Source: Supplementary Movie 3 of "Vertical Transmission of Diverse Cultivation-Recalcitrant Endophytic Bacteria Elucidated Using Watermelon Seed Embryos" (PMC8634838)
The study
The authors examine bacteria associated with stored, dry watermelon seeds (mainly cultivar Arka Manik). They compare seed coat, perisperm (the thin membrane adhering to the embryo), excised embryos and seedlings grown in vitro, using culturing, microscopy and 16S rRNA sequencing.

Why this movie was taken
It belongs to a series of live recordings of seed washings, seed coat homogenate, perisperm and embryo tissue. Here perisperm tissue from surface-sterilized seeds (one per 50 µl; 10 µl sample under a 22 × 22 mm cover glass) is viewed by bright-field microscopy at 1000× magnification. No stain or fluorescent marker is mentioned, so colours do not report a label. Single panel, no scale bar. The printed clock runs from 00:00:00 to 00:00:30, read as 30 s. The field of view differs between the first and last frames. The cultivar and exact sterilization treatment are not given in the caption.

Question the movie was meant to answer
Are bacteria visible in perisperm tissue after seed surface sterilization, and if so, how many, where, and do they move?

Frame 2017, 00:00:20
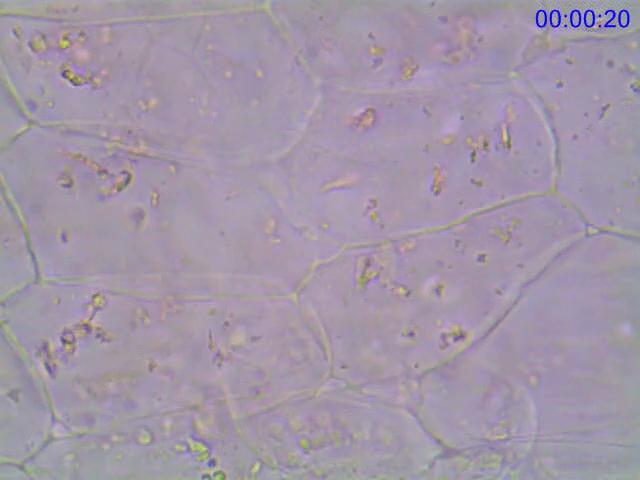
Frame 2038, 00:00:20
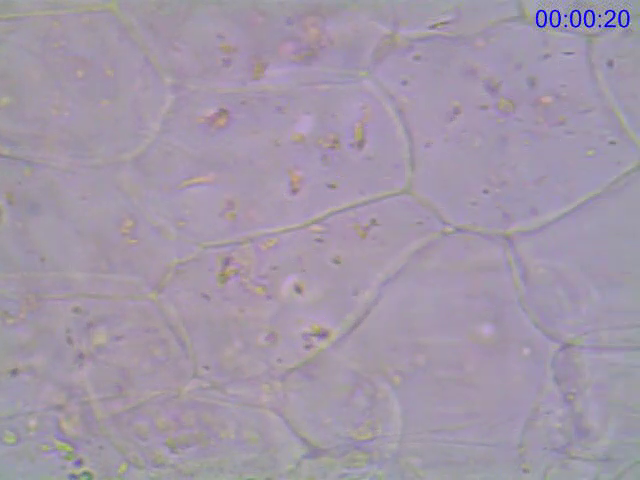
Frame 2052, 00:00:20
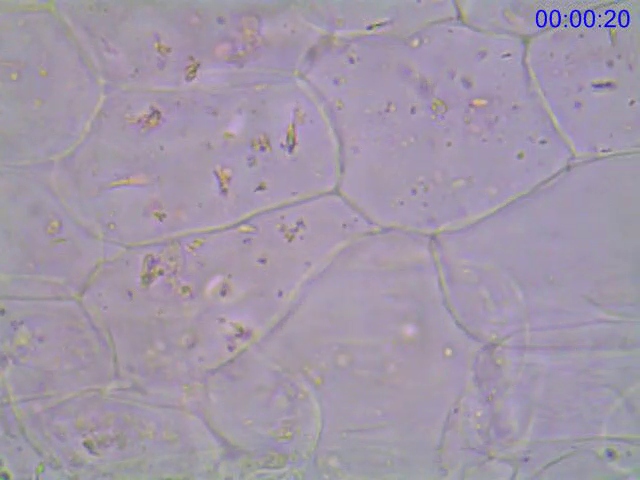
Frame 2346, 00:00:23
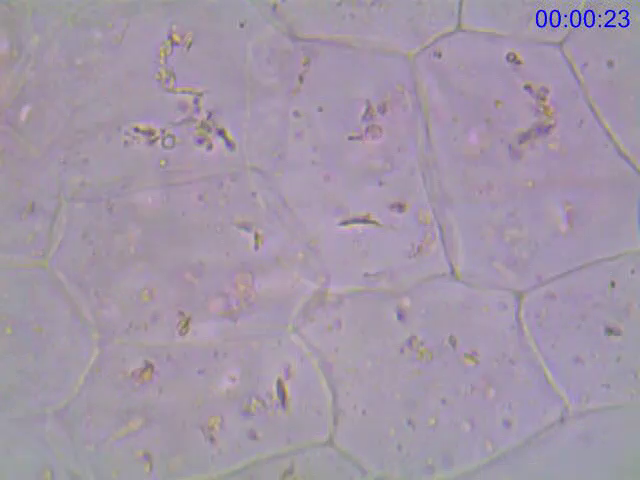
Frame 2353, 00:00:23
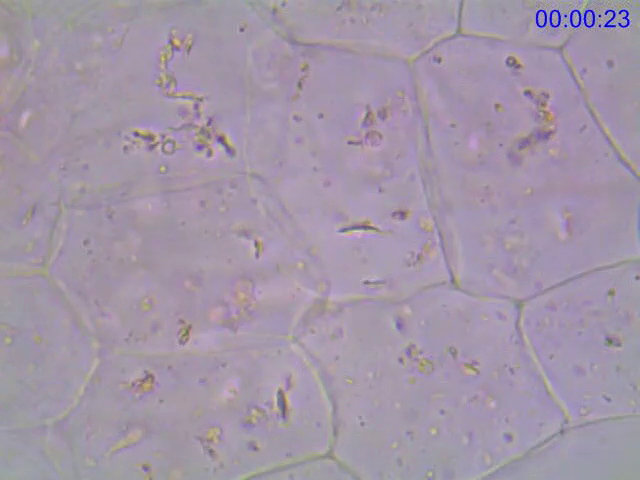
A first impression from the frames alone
Heavily loaded and almost empty cells share a wall. In the frames, the dotted cell holds many dots, short rods and a ring-like body, while the cells across its lower walls are almost clear. The boundary follows the wall, lasts through a small focus change, and no body is seen crossing it. Particles floating over the sheet should not respect a wall. Inference: contents are held cell by cell, through entry into some cells and not others, uneven breakdown of reserves, or loss of contents from opened cells. The pattern bears directly on whether these bodies are resident in the tissue.

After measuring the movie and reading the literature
A seed-membrane wall separates speckled and clear cells
In one focal plane of a watermelon seed membrane, four cells full of jiggling particles border two that look almost clear, but when the focus was moved over one of those two, many nearly still particles appeared, so "empty" is not shown.

The claim needs three tests. Depth comes first because it went against the finding: of two clear cells, one could be followed through focus, and it was not empty. At frames 1027-1063 the lower clear cell's footprint holds 28-30 spots per 10,000 pixels, as dense as a loaded neighbour (31-37), while the visible part of the dotted cell has 7; the contrast reverses. A stricter count agrees, and dots, droplets and rods are visible there. This meets the reader's own refutation condition for that cell, unless the bodies are in a layer beneath, which the different wall lines allow but do not prove. The right-hand clear cell was never swept.

The second test, the contrast in the reported plane, passed. The perisperm is a thin membrane around the embryo, seen here as polygonal cells. In frames 2065-2215, four loaded cells carry 20-31 spots per 10,000 pixels; the clear cells carry 9.8, partly folds, and 0.7. Fluctuation over time is high in 4 of 4 loaded cells and very low in 2 of 2 clear cells, and it stops at the wall. Particles in the dotted cell spread roughly in proportion to time, as Brownian motion would. Stage drift and repeated frames do not explain this.

The third test, whether bodies cross the wall, cannot decide. None did, but imaginary lines through open lumen were crossed almost as rarely.

Motion at the deeper plane is also ambiguous. None of 37 tracks in the lower clear cell moved, against 38% in the splinter cell, but a loaded cell was nearly as still (6%) though lively in its own plane (58%). Stillness may follow depth rather than cell.

I favour, at about even odds, particles confined in lumens at one level of a layered membrane, with two neighbours on one flank lacking them at that level. That applies to six cells of one specimen. A purely focal explanation remains a serious rival. Why cells differ (entry, reserve breakdown or washing-out) and what the bodies are is untested, as there is no stain.

The source-paper passages report abundant motile bacteria in perisperm without comparing cells. Figures 1-2, both supplementary figures and both tables add nothing on this. Figure 2A resembles the embryo-captioned Movie 6 by eye. The group had already reported in banana that motile units vary from cell to cell, with none obvious in some. Only the tissue and the in-plane measurement are left as new.

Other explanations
1. The whole contrast is a focal effect of a tilted or multilayered sheet (about 30%). For: C1 fills and D thins at frames 1027-1063. Against: walls of D, T, C1 and C2 are sharp together at frames 2065-2215, and density steps at the wall rather than grading. 2. True cell-by-cell loading through full depth, by selective entry or uneven reserve breakdown (about 10%). For: C2 has almost nothing in the plane seen. Against: the only clear cell tested failed. 3. Contents lost from opened or cut cells (about 8%). For: clear cells lie along one flank with folds and fibres. Against: no tear resolved. 4. Particles floating above the sheet (about 2%). Against: the motion map stops at walls. These shares are judgements, not measured.

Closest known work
Nearest: PMC4038436 (opened at passages), banana: "The motile units ... varied in their abundance from cell to cell or part of the tissue segment ... with no obvious ones in some cells or tissue parts", seen in different layers during fine focusing, motion resembling Brownian motion. Same kind of observation and method. What is left as new: watermelon perisperm of a dry seed, and a measured step at a shared wall in one plane. PMC7912260 (opened at passages): size and motility vary from cell to cell in cultures; motility could be induced by gentle pressure on the cover glass. PMC8967353 (opened at passages): in some species motility in some cells with non-motile bodies in most; cell disruption appeared necessary. PMC4455319 (search result only): particles along the banana cell periphery. Searches 26, 33, 35 returned no paper on individual watermelon perisperm cells apart from the source.

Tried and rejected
Emptiness of C1: rejected by the focal sweep. "No body crosses": dropped, phantom lines were crossed almost as rarely. Stillness of C1 as a cell property: weakened, because M was also still at that plane; at frames 943-985 9% of C1 tracks moved against 12% in M; at 1075-1111 80% of C1 tracks moved, but focus was changing and the other cells were at 72-100%. Raw C1 counts include folds and fibres, so compact blobs were counted too. D in the sweep is only 40% visible and gave 4-7 tracks. Clustering among neighbours: not tested, six cells are too few. Depth test of C2: impossible in this movie. Stain-based identity: no data.

